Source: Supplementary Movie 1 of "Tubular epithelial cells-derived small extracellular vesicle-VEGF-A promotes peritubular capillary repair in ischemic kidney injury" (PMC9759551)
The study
The authors use mice with kidney ischemia/reperfusion injury and cultured cells to ask how kidney tubule cells and the neighbouring peritubular capillaries communicate after injury. They look at the growth factor VEGF-A and at small extracellular vesicles (membrane vesicles of endosomal origin, typically 30–150 nm).

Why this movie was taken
It is part of the cell-culture work on how tubule cells handle VEGF-A. Immortalised mouse tubular epithelial cells (mTECs) were co-transfected with plasmids for VEGF-A-GFP (green) and CD63-mCherry (red; CD63 is used as a small-vesicle marker) and imaged live on an FV3000 confocal microscope 24 h after transfection. Single panel, both colours merged; yellow means green and red signal in the same pixels. The text does not clearly say whether these cells were under hypoxia. The frame interval and total duration are not given, and the frames shown have no clock or scale bar.

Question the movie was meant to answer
Where are the VEGF-A and CD63 signals in living tubule cells, how are they placed relative to each other, and how do they change over time?

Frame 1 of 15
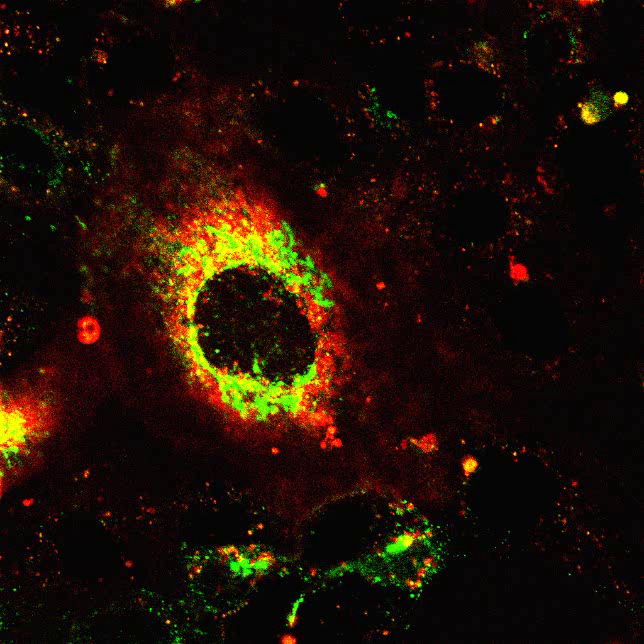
These kidney tubule cells are making two tagged proteins that share an early secretory route. VEGF-A is normally translated into the ER, processed in the Golgi and secreted, signalling to nearby capillary endothelium. CD63, a tetraspanin, also passes through the ER and Golgi, then concentrates in late endosomes, multivesicular bodies and lysosomes; some multivesicular bodies fuse with the plasma membrane and release small vesicles. The experiment asks whether VEGF-A enters that CD63 pathway.

The central cell is already heavily loaded with both proteins. VEGF-A-GFP forms dense, ribbon-like patches hugging a largely signal-free nucleus, probably ER and Golgi cargo. CD63-mCherry fills the same zone and spreads farther out as grains and haze. The two overlap extensively above and beside the nucleus, yet some VEGF-A ribbons on one flank carry little CD63, so the compartments are not identical. Dimmer neighbours, with less crowding, hold a compact, Golgi-like VEGF-A mass with CD63-rich puncta around it.

Overlap could mean VEGF-A in endosomes, but equally two overexpressed proteins crossing the same ER and Golgi, or stacked organelles and bright, near-saturated signal. Individual small vesicles are below confocal resolution, so the puncta are probably endosomes, lysosomes or clusters. One still frame cannot show transport or release.

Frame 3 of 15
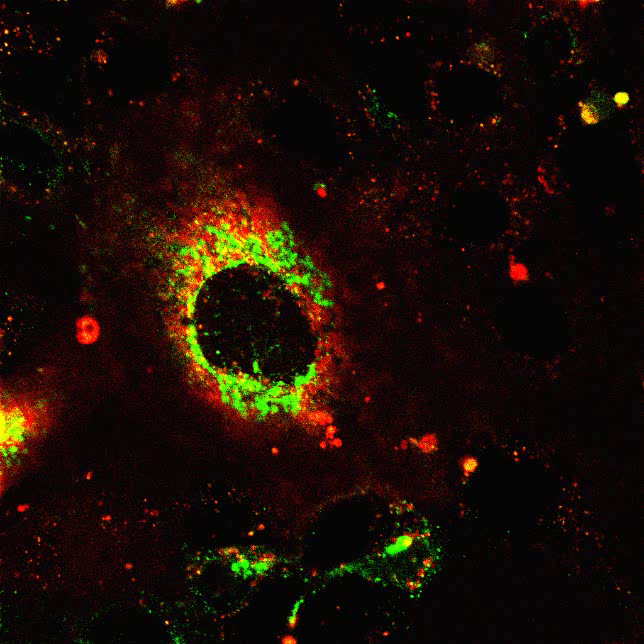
The central cell holds its VEGF-A in a stable membrane scaffold: the VEGF-A-GFP ribbons beside the nucleus keep their shape and place, as expected of ER or Golgi whose cargo is continually replaced, rather than of vesicles leaving. Both tags lose a little over a quarter of their unsaturated signal around the nucleus; the ribbons look steadier only because many are near saturation. CD63-mCherry is no stronger on the ribbons than between them, so much of the overlap probably reflects a broad CD63 signal lying across the same zone. Equal fading of both proteins fits bleaching or slight focus change better than CD63 release.

A lower neighbouring cell changes more. Its dark, probably nuclear, zone fills with diffuse CD63 signal while CD63 bodies around it shift, although other nuclei stay dark. That cell is probably moving or changing height, so the optical section now passes through cytoplasm over or under its nucleus.

A large CD63-rimmed body, probably a swollen endosome or lysosome, keeps its internal pocket and side notch.

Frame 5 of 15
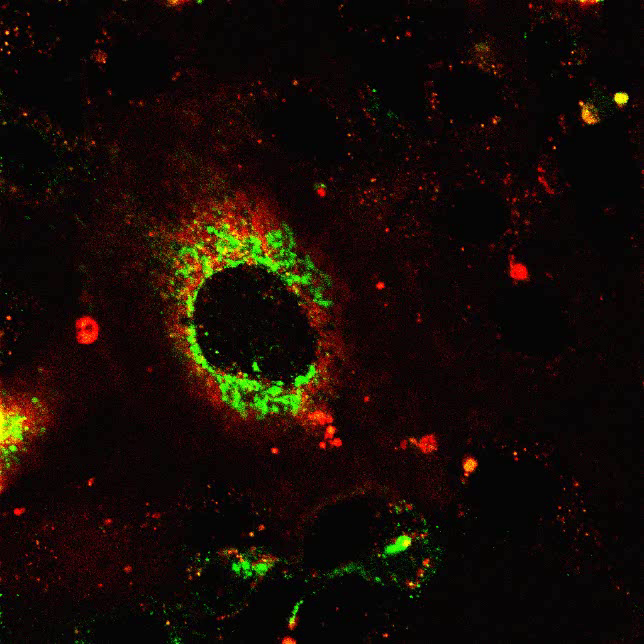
The tubule cells keep most of their VEGF-A in the same perinuclear compartments while both tags fade further. In the central cell the VEGF-A-GFP ribbons hold their pattern, and mixed signal shrinks to scattered grains, mostly above the nucleus. Much of that shrinkage is loss of detectable signal rather than the proteins separating, because VEGF-A and CD63-mCherry have each dropped to about half at the same rate. CD63 still shows no enrichment along the ribbons, which argues against most of this VEGF-A sitting in CD63 membranes.

Compact CD63 bodies beside this cell do not dim, and a curved string of CD63 grains in a neighbour keeps its shape and is, if anything, slightly brighter than at the start, without being saturated. Uniform bleaching cannot explain this; focus changes or a more stable pool in these organelles could.

In the lower neighbour, diffuse CD63 spreads across the former dark zone and its CD63 bodies shift further, consistent with movement of that cell. A VEGF-A spot at the rim of the bright cell at the field's edge brightens, so it probably entered focus; no outward path or release is seen.

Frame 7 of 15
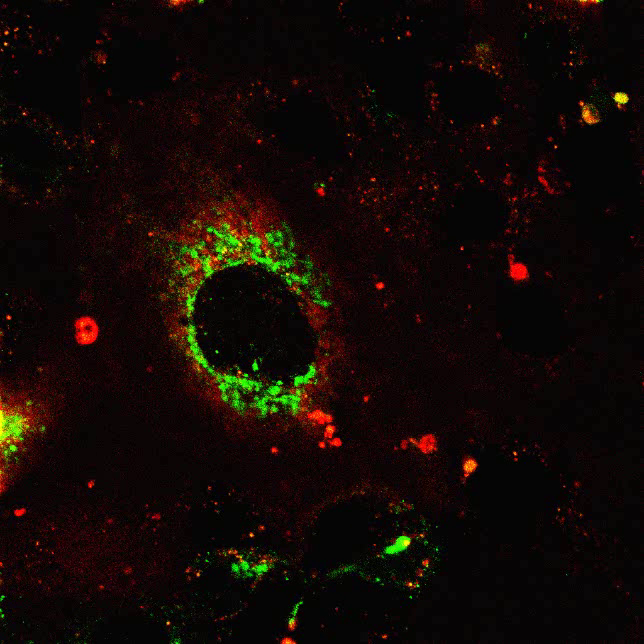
The central cell still holds most of its visible VEGF-A in the same perinuclear membranes, with no net move outward. Its VEGF-A-GFP ribbons keep their layout but look thinner on the upper flanks, while the surrounding CD63-mCherry dims by the same proportion. Bleaching with some focus drift explains this parallel loss more simply than secretion.

VEGF-A and CD63 do stay associated at a few places. Just outside the bright perinuclear zone, VEGF-A spots remain beside a CD63 body, and the group barely shifts, suggesting tethered organelles or two domains of one endosome. Larger mixed bodies in a neighbouring cell also persist. The argument against VEGF-A in CD63 compartments needs a qualification: EGFP loses signal in acidic lysosomes (PMC4207750), whereas mCherry resists acid quenching (PMC3931630), so VEGF-A there could be under-detected.

In the lower neighbour the diffuse CD63 signal has stopped rising and several small CD63 bodies fade, as expected if they have slipped out of the focal plane. The curved string of CD63 grains elsewhere does not change shape.

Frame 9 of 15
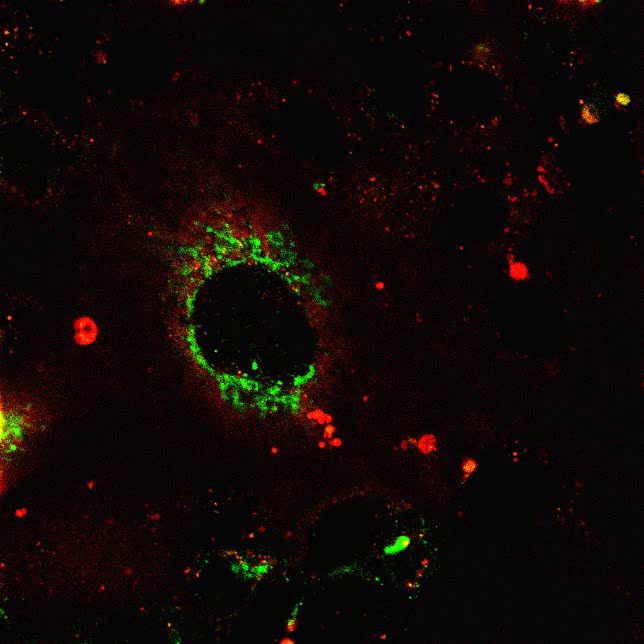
The central tubule cell still keeps its VEGF-A in the same perinuclear network, and nothing shows that the store is being exported. Its VEGF-A-GFP ribbons fade unevenly, slightly more on the upper outer flank, opening into thin strands and loops. The layout holds and no stream of carriers appears, so bleaching or slight defocus explains the loss better than secretion. The persistent band along the nuclear edge favours perinuclear ER, perhaps including nuclear envelope, for part of this pool.

CD63 organelles mostly hold their form. The curved string of CD63 grains in a neighbour keeps its length and brightens a little, with faint CD63 on its inner side, as if more of one endosome cluster were entering focus. The large CD63-rimmed body drifts slowly away from the central nucleus with its pocket and notch intact. The VEGF-A spots and their CD63 partner change outline but stay together, which supports a lasting association without proving a shared membrane. One mixed body in a neighbour becomes relatively richer in CD63; GFP bleaching or acid quenching could cause this without VEGF-A leaving.

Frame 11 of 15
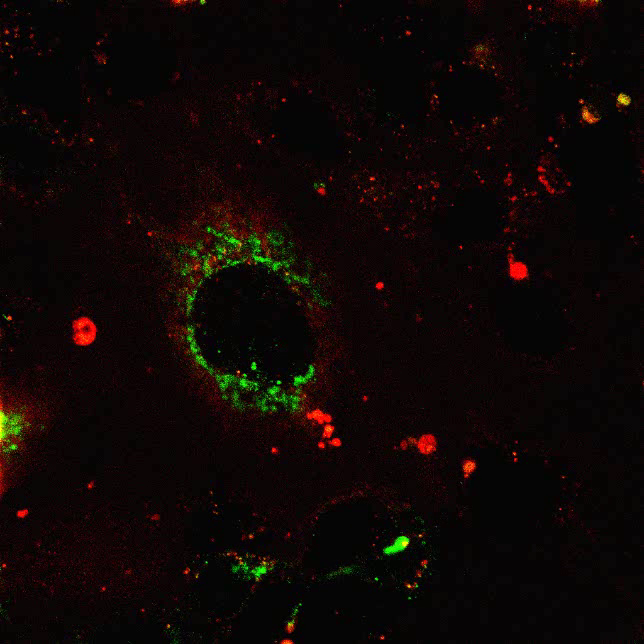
A VEGF-A carrier appears in the endosomal system near the bright cell at the field's edge. A small CD63 body there, which already held a little VEGF-A, gains a short VEGF-A-GFP streak on one side by this frame. New signal cannot be bleaching, so the streak most likely moved into the plane and came against the body; touching is not shown, and neither is VEGF-A entering it.

The central tubule cell still holds its VEGF-A in place. Its network loses signal again, yet strands and loops keep their positions and no spots appear farther out, so bleaching with focus drift still explains the loss best. The band along the nuclear edge now looks beaded. That could be noise in a weakening signal, but it leaves Golgi elements wrapped around the nucleus as plausible as the perinuclear ER favoured earlier. A few VEGF-A spots within the nuclear outline also stay put, probably in membrane just above or below the nucleus, or in envelope folds.

The large CD63 body drifts slightly with its pocket and notch unchanged, so its internal layout is stable. The VEGF-A–CD63 group outside the perinuclear zone persists, with VEGF-A dimmer, showing lasting association but not transfer.

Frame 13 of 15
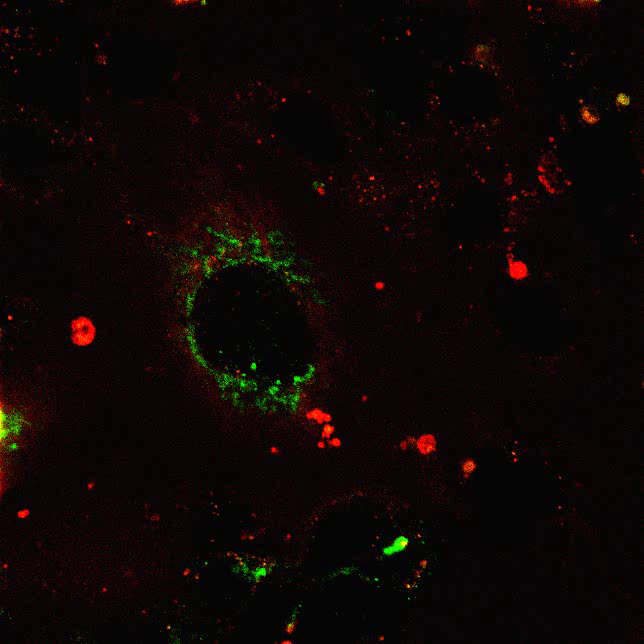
A mobile VEGF-A carrier passes a stationary CD63 body near the cell at the field's edge. The short VEGF-A-GFP streak on one side of this body lies on the opposite side one frame later and is gone by this frame, while the CD63 body stays put at nearly the same brightness. A change of side followed by abrupt loss fits a tubular or vesicular carrier moving past, or a brief contact, rather than bleaching. Delivery of VEGF-A into the body is not shown, because its own faint VEGF-A does not rise lastingly.

The central tubule cell still keeps its visible VEGF-A in the same perinuclear membranes, with no sign of dispatch. Its strands thin again and the band along the nuclear edge weakens, but both keep their layout. Compact VEGF-A spots over the lower nucleus fade less than the surrounding network. They may hold denser cargo, or near-saturated signal may mask their bleaching, so a separately retained pool is not shown.

The VEGF-A–CD63 group outside the central perinuclear zone remains together. The large CD63 body keeps its pocket and notched edge while drifting a little farther, so it moves as one stable organelle.

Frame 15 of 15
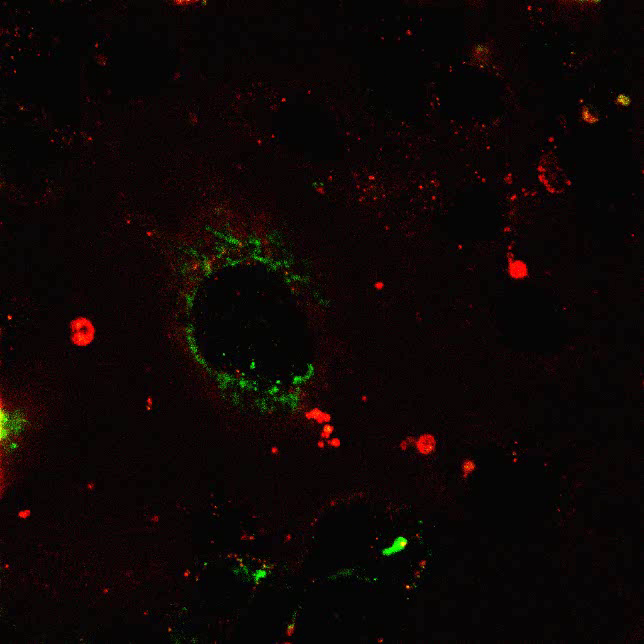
An endosomal carrier comes into view in the cytoplasm between the central cell's nucleus and the large CD63 body, though the border between cells is not marked there. The spot held no such structure before; a small, curved CD63 structure then appears at nearly full brightness and one frame later has moved roughly a seventh of a nuclear width and narrowed into a short, upright rod. Gain of signal cannot be bleaching, and nearby structures do not jump, so it most likely travelled into the focal plane, probably a late endosome or cluster carried on microtubules. Abrupt arrival does not show budding from the large body, and its size and changing shape do not fit a single small vesicle. A fleck of mixed signal lies at the same end of it in both frames, so it may carry some VEGF-A, but the fleck is only a few pixels wide.

The perinuclear VEGF-A-GFP network keeps its layout as it dims slightly. The VEGF-A–CD63 group persists, now with weaker CD63. Across the movie, VEGF-A stays mostly perinuclear, with limited, persistent CD63 association elsewhere; this fits some VEGF-A entering endosomes, but shows neither loading into small vesicles nor release.

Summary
Tubule cells normally translate VEGF-A into the ER and pass it through the Golgi for secretion, while CD63 travels on to late endosomes, multivesicular bodies and lysosomes. At frame 1, both proteins crowd around the central nucleus and overlap extensively. Both then fade there at about the same rate, to roughly half by frame 5 and 11–16% by frame 15 in unsaturated areas, while the VEGF-A ribbons, probably ER or Golgi, keep their layout. No outward stream of carriers appears, so bleaching with some focus change explains the loss better than export.

Fading is not uniform. Compact CD63 bodies hold their brightness, and a curved string of CD63 grains in a neighbour keeps its shape and brightens without saturating, so bleaching alone is not enough. In a lower neighbour the dark, probably nuclear, zone fills with diffuse CD63 over frames 1–5 as its CD63 bodies shift and later fade, probably because that cell moved relative to the focal plane. The large CD63 body drifts about a quarter of its width with its pocket and notch intact. A VEGF-A streak appears beside a small CD63 body at frame 11, lies on its other side at frame 12 and is gone by frame 13. A CD63 carrier appears at frame 14 and moves by frame 15. A VEGF-A–CD63 group outside the central perinuclear zone persists throughout, though weakened. Elapsed time is unknown.

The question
The movie answers this partly. VEGF-A is mainly perinuclear, as ribbons in the central cell and compact masses in neighbours; CD63 is perinuclear and in scattered bodies. Overlap looks broadest at frame 1, but CD63 is never enriched along the VEGF-A ribbons compared with the spaces between them, so the two probably share a crowded zone more than a compartment. The later fall in mixed signal is largely both tags dropping below detection. Some association persists: mixed grains above the nucleus, mixed bodies in neighbours, and the adjacent group (frames 1–15). Early saturation and possible acid quenching of GFP leave the true overlap uncertain. Over time, a few carriers move or come into view while most VEGF-A stays in place. Loading into small vesicles, release and uptake are not shown.

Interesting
1. A short VEGF-A streak changes sides of a stationary CD63 body within one frame (frames 11–12) and is gone by frame 13. It could be a secretory tubule passing by, or a brief contact with an endosome. The event is clear, but contact and delivery are guesses. Test with faster z-stacks, a Golgi-exit marker and super-resolution imaging.

2. A neighbouring cell keeps a dense VEGF-A mass with a mixed spot at one end (frames 1–15), retaining about 60% of its signal while a Golgi-like mass nearby keeps about 20%; part of the difference may be saturation. It could be condensed Golgi cargo beside an endosome, or an overexpression aggregate. Persistence is clear, identity is a guess. Test with ER, Golgi and endosome markers, photobleaching recovery, and endogenously tagged VEGF-A.

3. Separate VEGF-A spots lie within the central nuclear outline and outlast much of the network (clearest in frames 9–15). They could lie in envelope folds or in membrane above or below the nucleus; a truly intranuclear location is less likely. Confidence in location is low. Test with z-stacks, a lamin marker and a GFP-only control.

